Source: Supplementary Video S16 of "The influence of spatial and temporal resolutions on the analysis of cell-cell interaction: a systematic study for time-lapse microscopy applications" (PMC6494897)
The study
The authors use simulated videos and real organ-on-chip videos to ask how pixel size and frame rate affect automatic cell tracking and the measures of cell movement and contact taken from it.

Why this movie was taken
It is one of seven cropped regions (Videos S12-S18) from the comparative (treated) case; six others are from the untreated control. The drug is not named in the text. Human BT474 breast cancer cells (HER2+) and blood immune cells (PBMCs) from healthy donors, mixed about 1:10, are embedded in a 3D collagen gel in a microfluidic chamber. Cells are unlabelled; this is transmitted light, in grey, single panel. Each crop is centred on one target cancer cell. Images were taken every 20 s for 3 h at 0.454 µm per pixel, so the crop is about 137 µm wide if not rescaled. The file has 541 frames, but only about half are distinct. No clock or scale bar is visible.

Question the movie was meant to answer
How do immune cells move around the central target cell, and for how long do they stay near it?

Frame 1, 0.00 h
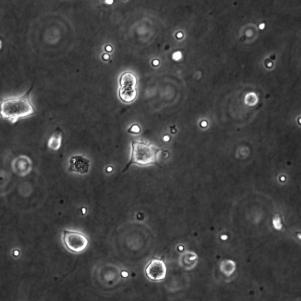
This is a small tumour-immune ecosystem in a 3D collagen gel: HER2+ BT474 breast cancer cells share the matrix with donor PBMCs, a mix mainly of lymphocytes, NK cells and monocytes. Immune cells typically crawl through collagen by actin-driven shape change, pausing where they adhere to a target. Cytotoxic cells must stay long enough to form a synapse and release perforin and granzymes. The drug is unnamed; a HER2 antibody, which would let Fc-receptor-bearing cells grip the tumour cell, is only a guess. The experiment asks how immune cells move around the central cell and how long they stay.

The central cancer cell appears alive and attached, its angular body drawn out into thin processes that probably grip collagen. A tapered, probably polarised immune cell sits just above it, a round one lies near its upper flank, and a dim small body abuts its side. Cells lie at different depths, as the ringed, defocused ones show, so apparent contact is provisional. Most small cells are round, consistent with rest or early adhesion. Elsewhere, a two-lobed cell may be finishing division or be an adherent pair, and a dark, granular cell may be stressed or dying. Motion and killing cannot yet be judged.

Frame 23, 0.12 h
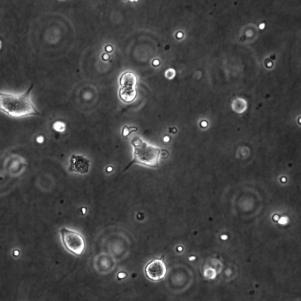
The central cancer cell becomes active on the side facing the tapered immune cell. A small bump comes and goes on its upper edge, then its upper corner pushes out a rounded, granular lobe in the last two to three minutes. The immune cell, after several minutes of changing shape almost in place, puts out a thin curved process beside that lobe. They now look in contact or nearly so, though a depth offset is possible. The lobe could be an actin-driven protrusion or a pressure-driven bleb; the cell otherwise keeps its body and anchoring process, so nothing indicates death.

Elsewhere the immune population splits in two. Some cells crawl one to several cell widths and alternate between stretched and round, including one that leaves the lower edge of the neighbouring cancer cell, a brief encounter. Many small round cells stay put, including the one by the central cell's upper flank, so their nearness may be passive trapping in the gel. The two-lobed cell shows no further separation, and the dark granular cell stays inert.

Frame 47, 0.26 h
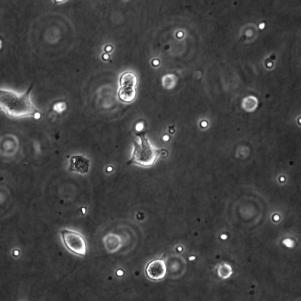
The central cancer cell repeatedly reaches out on the side facing the immune cell. Its lobe first draws into a thin, forked process, then collapses within about two minutes, leaving a compact, angular body and a visible gap. After a pause it rises again into a tapered protrusion that now meets or nearly meets the immune cell. Meanwhile its lower anchoring process shortens. The tapered shape and quick reversal suggest actin-driven extension alternating with actomyosin contraction more than a simple bleb. Part of the curved process I gave to the immune cell earlier may have been this cancer cell's tip.

The immune cell shifts around to sit directly above, alternating round and elongated. This is intermittent contact at most, not a stable synapse, and the target shows no sign of death.

Near the left-hand cancer cell, one small immune cell moves up to its pointed tip and stays there, while a larger one approaches and turns away. The round cell by the central target's upper flank barely moves, which still fits passive trapping.

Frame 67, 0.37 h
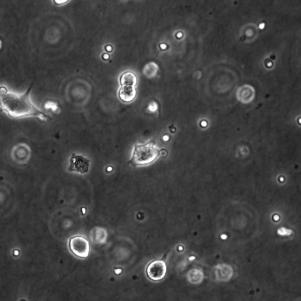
The central cancer cell lets go of the immune side, and the encounter breaks off. Its tall protrusion collapses within about a minute into a looped lobe, swings away from the immune cell, and is absorbed over the next two minutes, leaving a compact body with a ragged, ruffling upper edge. Probably the tip lost adhesion and actomyosin pulled it back. The immune cell crawls off, alternating round and elongated, and a gap of more than two of its widths opens. The contact was brief, with no sign of damage so far.

A small round immune cell beyond the two-lobed cell, still until now, sends out a process and moves away as a larger cell passes. So roundness and stillness can mean a reversible pause, which weakens my trapping explanation. At the left-hand cancer cell's tip, the small immune cell loses its round shape late on, as the larger one returns beside it. The lower-left spindle-shaped cell retracts its points and rounds up; contraction, detachment or early mitosis could explain this.

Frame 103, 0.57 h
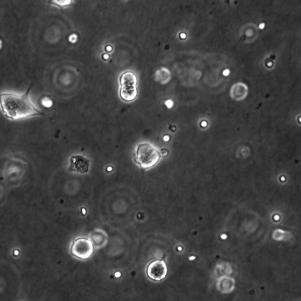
The central cancer cell draws in its angular corners and becomes a compact, nearly round body after the immune encounter ends, but it first touches out at two passive neighbours. In about a minute it pushes a thin, dark-tipped process up to the still immune cell at its upper flank. It then pulls this back into a lobe that rolls onto the small flank body, and a last thin process points at the still cell before all of it is absorbed. Stubby lobes follow on the lower side. Actomyosin contraction with weakening grip on collagen probably drives the rounding, while actin still powers brief protrusions; early mitotic rounding or stress remains possible. The departed immune cell crawls alongside the two-lobed cell but does not return, so nothing ties the rounding to a sustained attack.

Immune encounters elsewhere also split. Of the two cells at the left-hand cancer cell's tip, one, probably the smaller, leaves and then rounds up and stops, while the other stays, changing shape. Near the top, the small cell that restarted earlier rounds briefly, flattens, slips past its neighbour, crawls on and rounds again, so its pauses are reversible.

The two-lobed cell keeps its waist, so it is neither separating nor visibly merging. The lower-left cell stays rounded.

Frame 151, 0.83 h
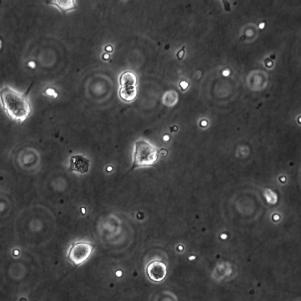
The central cancer cell spreads again after its rounded phase, so the rounding was reversible, and mitotic entry or a lasting attack is now less likely. It stays compact at first, then extends a point at its lower side, and within about three minutes flattens into an angular body with thin processes, presumably as actin-driven protrusions regain their grip on collagen. The departed immune cell moves farther off, while the round one at the upper flank and the dim body at its side hold position.

The left-hand cancer cell withdraws its tip and redirects its body downward, away from the immune cell there. That cell stays nearby, changing shape, so here the cancer cell opens the gap. The lower-left cell regains blunt corners, which also argues against mitosis.

Two paused immune cells restart: one near the upper left crawls off, and a long-still round one above the central cell turns slender and moves away in the last few minutes, more evidence that roundness is often a pause.

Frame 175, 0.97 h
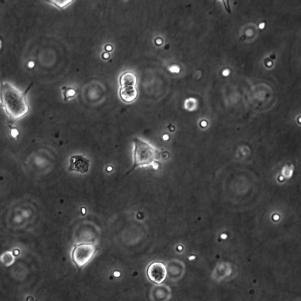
The central cancer cell keeps regaining its grip on the collagen, ending flatter and triangular with a lengthened anchoring process, while a bright body begins to work along its lower side. This body comes out of the cancer cell's lower outline within the first two minutes, slides to the base of the anchoring process, then reverses and ends as a knob at the opposite lower corner. Its travel in both directions, small size and brightness suggest an immune cell, probably one that reached the cell from another depth because no approach was seen. A bleb or ruffle at the start remains possible. The cancer cell stays anchored, with no sign of death.

The left-hand cancer cell loses both close neighbours. The immune cell near its former tip crawls away, and a small bright body emerges from its lower end and separates, probably another immune cell that had been pressed against it.

At the far right, a larger mobile cell changes shape as it reaches a small round cell and slips past without dislodging it. The newly mobile slender cell rounds again after its run. The round cell at the target's upper flank stays put, so nearness alone still does not show engagement.

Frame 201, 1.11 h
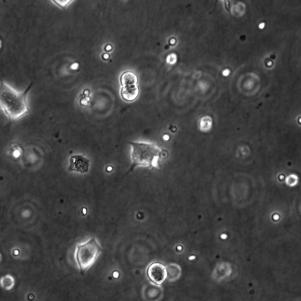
The bright knob at the central cancer cell's lower corner keeps behaving like an immune cell. It stretches away from the target within about three minutes, rounds just below it, then moves back along the lower edge and elongates over the corner, so a bleb or ruffle is now unlikely. This looks like local probing, with adhesion probably limiting its escape, though a depth offset could still mimic contact. The target meanwhile broadens into a flat, four-cornered shape and keeps its anchoring process, so there is no sign of damage.

Above the central cell, the larger round immune cell reaches a stationary small one and ends over its position, where the small cell is no longer distinct. Overlap is likeliest; adhesion or uptake remains possible.

Two immune cells near the upper left show two gaits. The paused one stays put for about five minutes, then elongates and runs several widths in three to four minutes. Its neighbour ruffles and lobes continuously while creeping about two widths toward the two-lobed cell, so its shape change also drives slow migration. The small cell that left the left-hand cancer cell wanders just below it. The lower-left cancer cell spreads further, supporting recovery rather than mitosis.

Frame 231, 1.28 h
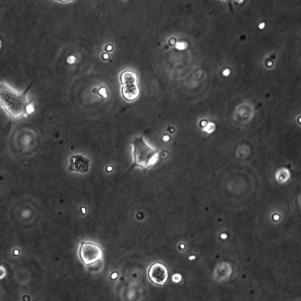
The immune cell at the central cancer cell's lower corner stays for this whole interval without settling into one fixed contact. It stretches outward, rounds at the corner, returns along the lower edge, then flattens against the lower flank. This repeated probing strengthens the case for adhesion, though depth overlap is still possible. The target shifts from four-cornered to taller, raising its upper tip while keeping its anchoring process, so there is no visible injury.

The left-hand cancer cell regains an old partner: the small immune cell that left its lower end about 15 minutes ago has loitered below and now crawls back up onto its lower corner. It may be held nearby by adhesion, gel structure or a local signal. Above and beyond the target, the hidden small cell reappears beside its larger neighbour, so I was right to favour overlap and can drop uptake. Beside the round cancer cell at the bottom, a ringed body sharpens into a compact one, probably an immune cell migrating through depth.

The lower-left cancer cell rounds again above a dimmer lobe, which weakens my steady-recovery reading; contraction, an underlying cell or early mitosis remain possible.

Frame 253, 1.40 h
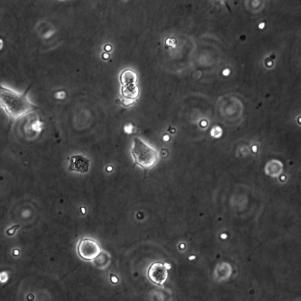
The immune cell that had been probing the central cancer cell now crawls off its lower corner. It climbs the target's flank to the upper tip in about five minutes, stretches off the tip and ends just clear of it. It had stayed close for roughly half an hour, so this looks like mobile scanning, and any adhesion was readily reversible. The target smooths into a teardrop and swaps its anchorage: the old process is drawn in while a thin new one appears at a different lower point, consistent with adhesion turnover on collagen. It shows no blebbing or collapse, though delayed killing cannot be excluded.

Other cancer cells are surveyed similarly. An immune cell reaches the two-lobed cell's lower lobe and slides beneath it, flattening there. At the left-hand cancer cell, one immune cell moves off the lower corner while another briefly visits the tip. At the bottom, one passes under or over the round cancer cell and emerges on its other side.

A long-still small cell at the right restarts and crawls several widths. The lower-left cancer cell's dim lobe shifts outward as a distinct ring, favouring a separate underlying cell.

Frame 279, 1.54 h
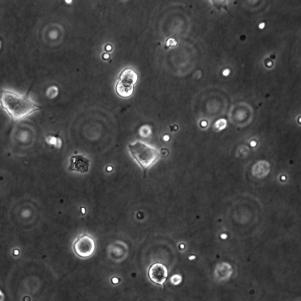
The immune cell that had just stepped clear of the central cancer cell returns to it. It reaches the upper tip within about three minutes, stretches against it, then slides along the upper edge and rounds up just clear by the end, still scanning rather than locked in a synapse. The target broadens from a teardrop back to an angular shape, and the new process at its lower point sharpens into its anchor. Probably it is respreading on collagen, which argues against delayed injury so far.

The two-lobed pair tilts by about 20 degrees as its visitor pushes from beneath the lower lobe to its side, probably levered by the crawling cell, which is then no longer distinct. It probably overlaps the pair; uptake is possible but not shown. Beside the bottom round cancer cell, an immune cell constricts into a hooked, dumbbell-like shape before rounding up nearby, as if squeezing through a narrow matrix gap.

The ringed body now separates clearly from the lower-left cancer cell, confirming it as another cell. The cancer cell itself stays round, cause unknown.

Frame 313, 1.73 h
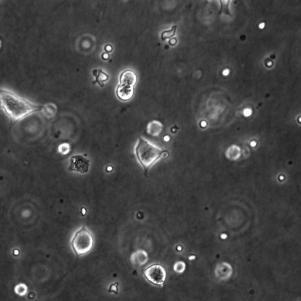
The immune cells keep scanning, with contacts lasting minutes. The two-lobed cell's visitor reappears at its flank, stretches away and separates within about six minutes, ending as a branched, probably protruding cell. That rules out the uptake I had left open; the pair looks unharmed.

The central cancer cell's visitor stays close without locking on: it slides along the upper edge, over or under a small still cell, then comes back and rounds up clear of the target. The target raises its upper tip and draws its flank out to the dim body there, perhaps by adhesion, and keeps its anchoring process.

At the left-hand cancer cell, an immune cell quickly reaches the tip, then shifts outward as the tip thins toward it, suggesting attachment, though depth overlap is possible. The ringed cell that left the lower-left cancer cell reaches the bottom one, which becomes pointed on that side. The lower-left cancer cell itself elongates into a teardrop, again arguing against mitosis. A long-still small cell near the bottom turns spiky, another reversible pause.

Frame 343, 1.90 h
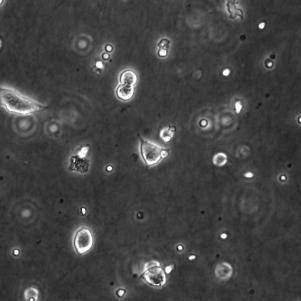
The immune cells keep changing partners. The central cancer cell's visitor moves away from the tip, stretches toward a small dark body, then overlaps it and the small still cell, so it is probably sampling other surfaces as well as the target. The target keeps its thin upper tip but loses its lower anchoring process in the last two minutes or so. As it has regrown or replaced such processes before, this suggests retraction rather than injury. The body at its flank stays tucked in.

The immune cell that earlier worked the left-hand cancer cell's lower corner now climbs onto the dark granular cell and stays several minutes, elongating along its top, so one cell surveys several targets in turn. A phagocyte sensing a dying cell is possible, but no uptake shows. At the bottom cancer cell, the ringed cell moves over its upper side while a second arrives and narrows beside it; depth overlap remains possible.

The left-hand cell's visitor leaves, blurring into another depth, while the tip extends unaided, weakening my attachment reading. Near the right, a long-still small cell elongates and crawls off within about four minutes.

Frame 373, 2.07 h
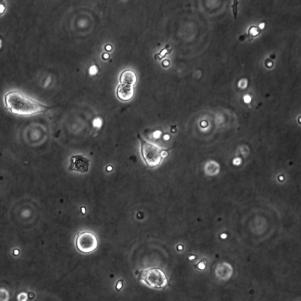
The immune cells keep breaking off contacts. The dark granular cell's visitor steps off within about two minutes and crawls several widths away, leaving its outline unchanged, so the idea of a phagocyte taking up dying material loses support. At the bottom cancer cell, the ringed cell fades into another depth, and the second visitor narrows along the flank, then leaves within about six minutes. Near the upper left, one cell presses against or over two still cells for a few minutes, then moves on.

The central cancer cell's visitor separates from the small still cell and rounds up between it and the target, close but not clearly attached. The target keeps its upper tip and flank body without regaining its lower anchoring process. It shows no blebbing or collapse, so stable partial retraction fits better than injury.

The left-hand cancer cell draws in its rear while its tip persists, probably through actomyosin contraction. The lower-left one rounds fully again, so its teardrop phase was weaker evidence against mitosis than I claimed; repeated contractile rounding remains possible.

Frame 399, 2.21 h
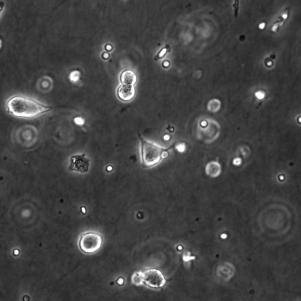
The immune cells keep moving across surfaces without settling on one. The central cancer cell's visitor spreads against its upper edge early on, crosses the still small cell, then crawls along to round up beside a thin process at the target's opposite flank within about eight minutes. That process was only a faint filament at the start and thickens and lengthens before the visitor arrives, so the cancer cell, probably by actin-driven extension along collagen, has built a new anchor there rather than reaching out in response. The target stays angular and still lacks its lower anchoring process, with no collapse, so this again fits scanning rather than a damaging synapse.

The bottom cancer cell gains a rounded body on one flank, first faint, then sharpening into a lobe with a narrow waist. Because it comes into focus, a cell rising through the gel, perhaps the ringed one, is likeliest; a large bleb is possible.

Near the upper right, a larger immune cell crosses a small still one, leaves it in place and stretches away. Another defocused cell drifts to the two-lobed pair's top, so that nearness need not mean contact. The left-hand cancer cell keeps drawing in its rear while its tip holds, and the lower-left one becomes slightly squarer, possibly starting to respread.

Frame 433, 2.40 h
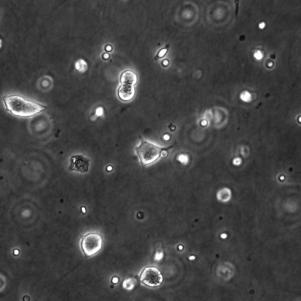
The central cancer cell remodels its free side as its immune visitor lets go of the opposite process. The visitor stretches and moves clear within the first four minutes or so and drifts about two of its widths outward. It then turns and comes partway back below the flank by the end, so it is still loitering near the target, with no sign of injury there. The target loses its thin upper tip, and its straight edge becomes scalloped between several points, probably where actomyosin pulls the membrane inward between collagen attachments.

At the bottom cancer cell, the flank body detaches and reaches a small still cell, so it was a separate cell and the bleb I left open is ruled out. The branched shape nearby was two overlapping cells: one stays, while the other loops around a paused cell and arrives just above the cancer cell.

The left-hand cancer cell reverses, shortening its long tip while pushing out a point at its rear. The lower-left one regains a blunt lower point, again favouring reversible contraction over mitosis. A round cell beyond the target travels several of its radii while staying largely round, so roundness does not always mean a pause.

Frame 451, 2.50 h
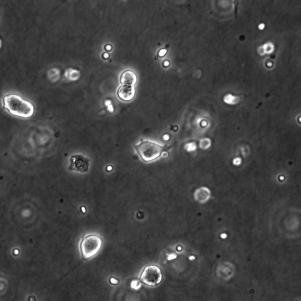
The central cancer cell tightens while its immune visitor makes one more brief pass and leaves. The visitor crawls back to the side process, meets or nearly meets its tip for about a minute, then stretches away. It ends beside a second immune cell that has squeezed past a small still cell in about two minutes, so immune cells may also be sampling each other. The target's scalloped edge smooths and its lower point draws in, which suggests released collagen attachments; the side process remains, with no sign of injury.

The left-hand cancer cell absorbs its tip and becomes blunt and capsule-shaped with no immune cell evident at the tip, so contraction there probably needs no contact.

The bottom cancer cell trades partners: the cell above touches its upper side for two or three minutes, then crawls off, while the former flank body returns to press against its lower flank. The round cell beyond the target travels about three more radii with only slight shape change, confirming that roundness can accompany migration.

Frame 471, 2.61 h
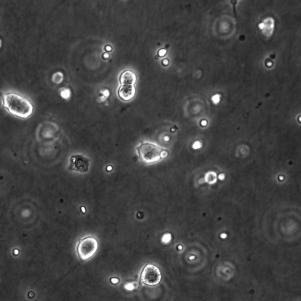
The immune cells now pair off more with one another than with the cancer cells. Beyond the central target, the pale cell its visitor had joined leaves within about two minutes, fades into another depth and travels toward the round migrating cell. A small cell that had stayed to one side crawls in during the last two minutes, so three immune cells gather, perhaps sampling each other's surfaces, though depth overlap is possible.

The visitor itself stays in the gap and does not return to the target. A defocused cell instead drifts over the still cell on the target's upper flank, so this nearness need not mean contact. The target remains angular and intact, while its flank body sits deeper in its corner, consistent with adhesion.

The bottom cancer cell loses both neighbours: one crawls away above, and the flank cell peels off, trailing a short tail, so this contact lasted minutes too. Near the upper right, the larger immune cell leaves one still cell for another. The left-hand cancer cell stays blunt.

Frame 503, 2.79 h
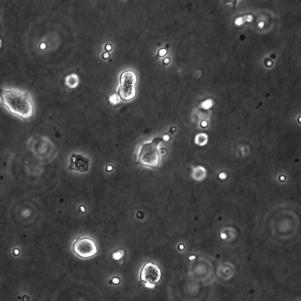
The central cancer cell reshapes largely on its own while its former visitor stays away. It draws in the flank holding the dim body, becomes squarer, and in the last few minutes raises a dark, rounded lobe toward the still cell above. Contraction on one side and actin-driven protrusion on the other would explain this. The flank body barely moves as the cancer cell's edge withdraws, so my adhesion reading weakens; it may simply be trapped in collagen. The target shows no sign of death.

The three-cell gathering disperses: the pale cell speeds off, while the round migrator moves toward the target but stops well short and turns back. The visitor crawls up to another still cell, circles beside it and rounds up.

At the bottom cancer cell, an immune cell crawls down onto the upper side, passes over or under it, and emerges flattened at the lower edge within about four minutes, another quick scan. The two-lobed pair gains a different visitor, the cell that earlier sampled the left-hand cancer cell and then the dark granular one, and it stays against the lower lobe for several minutes. One immune cell is thus surveying several bodies in series. The left-hand cancer cell regains sharp corners, so its blunt phase was reversible.

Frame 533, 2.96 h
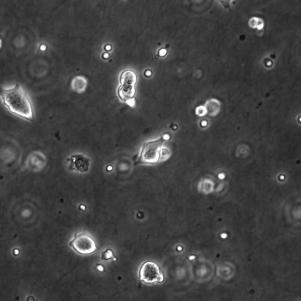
The central cancer cell stretches itself between two anchor points. Its rounded lobe narrows within a few minutes into a taper ending at the still cell above, while the opposite lower corner sharpens. This favours actin-driven protrusion and renewed grip on collagen over a bleb. The still cell does not move, so the tip may have met it by chance.

The former visitor comes back: it crosses the gap as a ringed, round cell and ends over the flank body in about nine minutes, so it too migrates without obvious elongation. Adhesion or overlap cannot yet be separated. The round migrator stays well below, near a small still cell. A defocused cell slips along the opposite flank and leaves, likely at another depth. The target shows no blebbing or collapse, though later killing lies beyond this record.

The two-lobed pair's visitor slides across the lower lobe and emerges beneath it, so its stay was still scanning. The bottom cancer cell's visitor remains, shifting around its flank. Near the top, a long-still cell makes a short run, then pauses again. The lower-left cancer cell regains corners, again favouring reversible contraction over mitosis.

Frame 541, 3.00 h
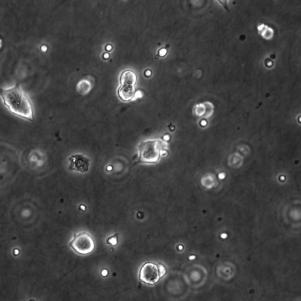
The ringed immune cell slides off the flank body and over or under the central target within about two minutes. Internal outlines shift across the target's upper part and end as an irregular pale shape in the corner below the still cell. The flank body is left distinct in place, so overlap fits better than adhesion between those two. The target broadens from a taper to a square, though the visitor probably adds to that outline. It shows no blebbing or collapse as the record ends.

The two-lobed pair's visitor creeps from beneath the lower lobe to its side, still joined or nearly joined by a thin tail, while the bottom cancer cell's visitor climbs its flank and flattens there. Near the lower-left cancer cell, a spiky immune cell elongates and crawls away from its neighbour.

Over three hours, immune cells revisit the target, but prolonged proximity includes moving probes and passive neighbours. No killing is visible, though the drug's effect cannot be judged without the control.

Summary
In this collagen gel, immune cells crawl by changing shape, pause, and survey cancer cells that repeatedly extend, contract and respread. At 0.00 h the central BT474 cell is angular, with a tapered immune cell above it. It protrudes toward that cell (0.12-0.26 h), then withdraws as the cell leaves (0.37 h). It touches out at its still neighbours, rounds by 0.57 h and respreads by 0.83 h, probably through alternating actin protrusion and actomyosin contraction. A second immune cell emerges at its lower side from about 0.86 h, probes there until 1.28 h, and crosses its flank to the upper tip by 1.40 h, while the target swaps one anchoring process for another. It works along the upper edge (1.54-2.07 h), reaches the opposite process by 2.21 h, makes a brief pass near 2.45 h, withdraws into the gap, and most likely is the ringed cell that comes back over the target at 2.96-3.00 h. Visits to the other cancer cells also last minutes, and some long-still immune cells restart. The target shows no blebbing or collapse, so no killing is visible, although later death is possible. One untreated crop of the study (Video S6) also keeps its central cell intact for 3 h, so survival here says nothing about the drug.

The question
The movie answers this partly. Mobile immune cells make short, shifting contacts and return: the first stays near for about 20 minutes with intermittent contact. The second remains within about two target-widths for roughly two hours, touching for minutes at a time, then leaving and coming back. Its track is continuous except around 2.55 h, where a defocused cell crosses it. The still cell at the upper flank and the small flank body stay for all 3 h, so proximity alone overstates engagement. The frames at 0.00, 1.54, 2.40 and 3.00 h show these different neighbours, with the 0.37 and 1.40 h notes covering the first cell's departure and the second one's move to the upper tip. Depth overlap, unlabelled identities and hand-followed paths limit the dwell times.

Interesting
First, cancer cells round and respread without dividing. The target does so between 0.57 and 0.83 h, and the lower-left cell is round at 1.54 h but cornered at 0.83 and 3.00 h. This could be cyclic contractility and collagen release. I am confident of the shape changes, less of the cause; actin and myosin reporters, with myosin inhibition, would test it.

Second, some long-still, round immune cells elongate and crawl off (0.37, 0.83, 1.90 h), while others migrate while round (2.40-2.50 and 2.79-2.96 h). Roundness is therefore a poor guide to state. I am fairly sure; subset labels, calcium imaging and a viability dye could distinguish resting, arrested and dying cells.

Third, one immune cell surveys in series: it leaves and revisits the left-hand cancer cell (about 0.9-1.4 h), mounts the dark granular cell (1.90 h), then joins the two-lobed pair (2.79-3.00 h), and none of them visibly dies or is engulfed. In another system, IL-2-activated NK cells also contact targets in series, but most of those contacts end in lysis (PMC1828617), whereas most resting NK cells did not kill K562 targets (PMC4820656). A resting killer, a non-killer subset or poor recognition could explain the difference. The path is fairly sure, the cause a guess; subset labels, a degranulation reporter and a viability dye would test it.

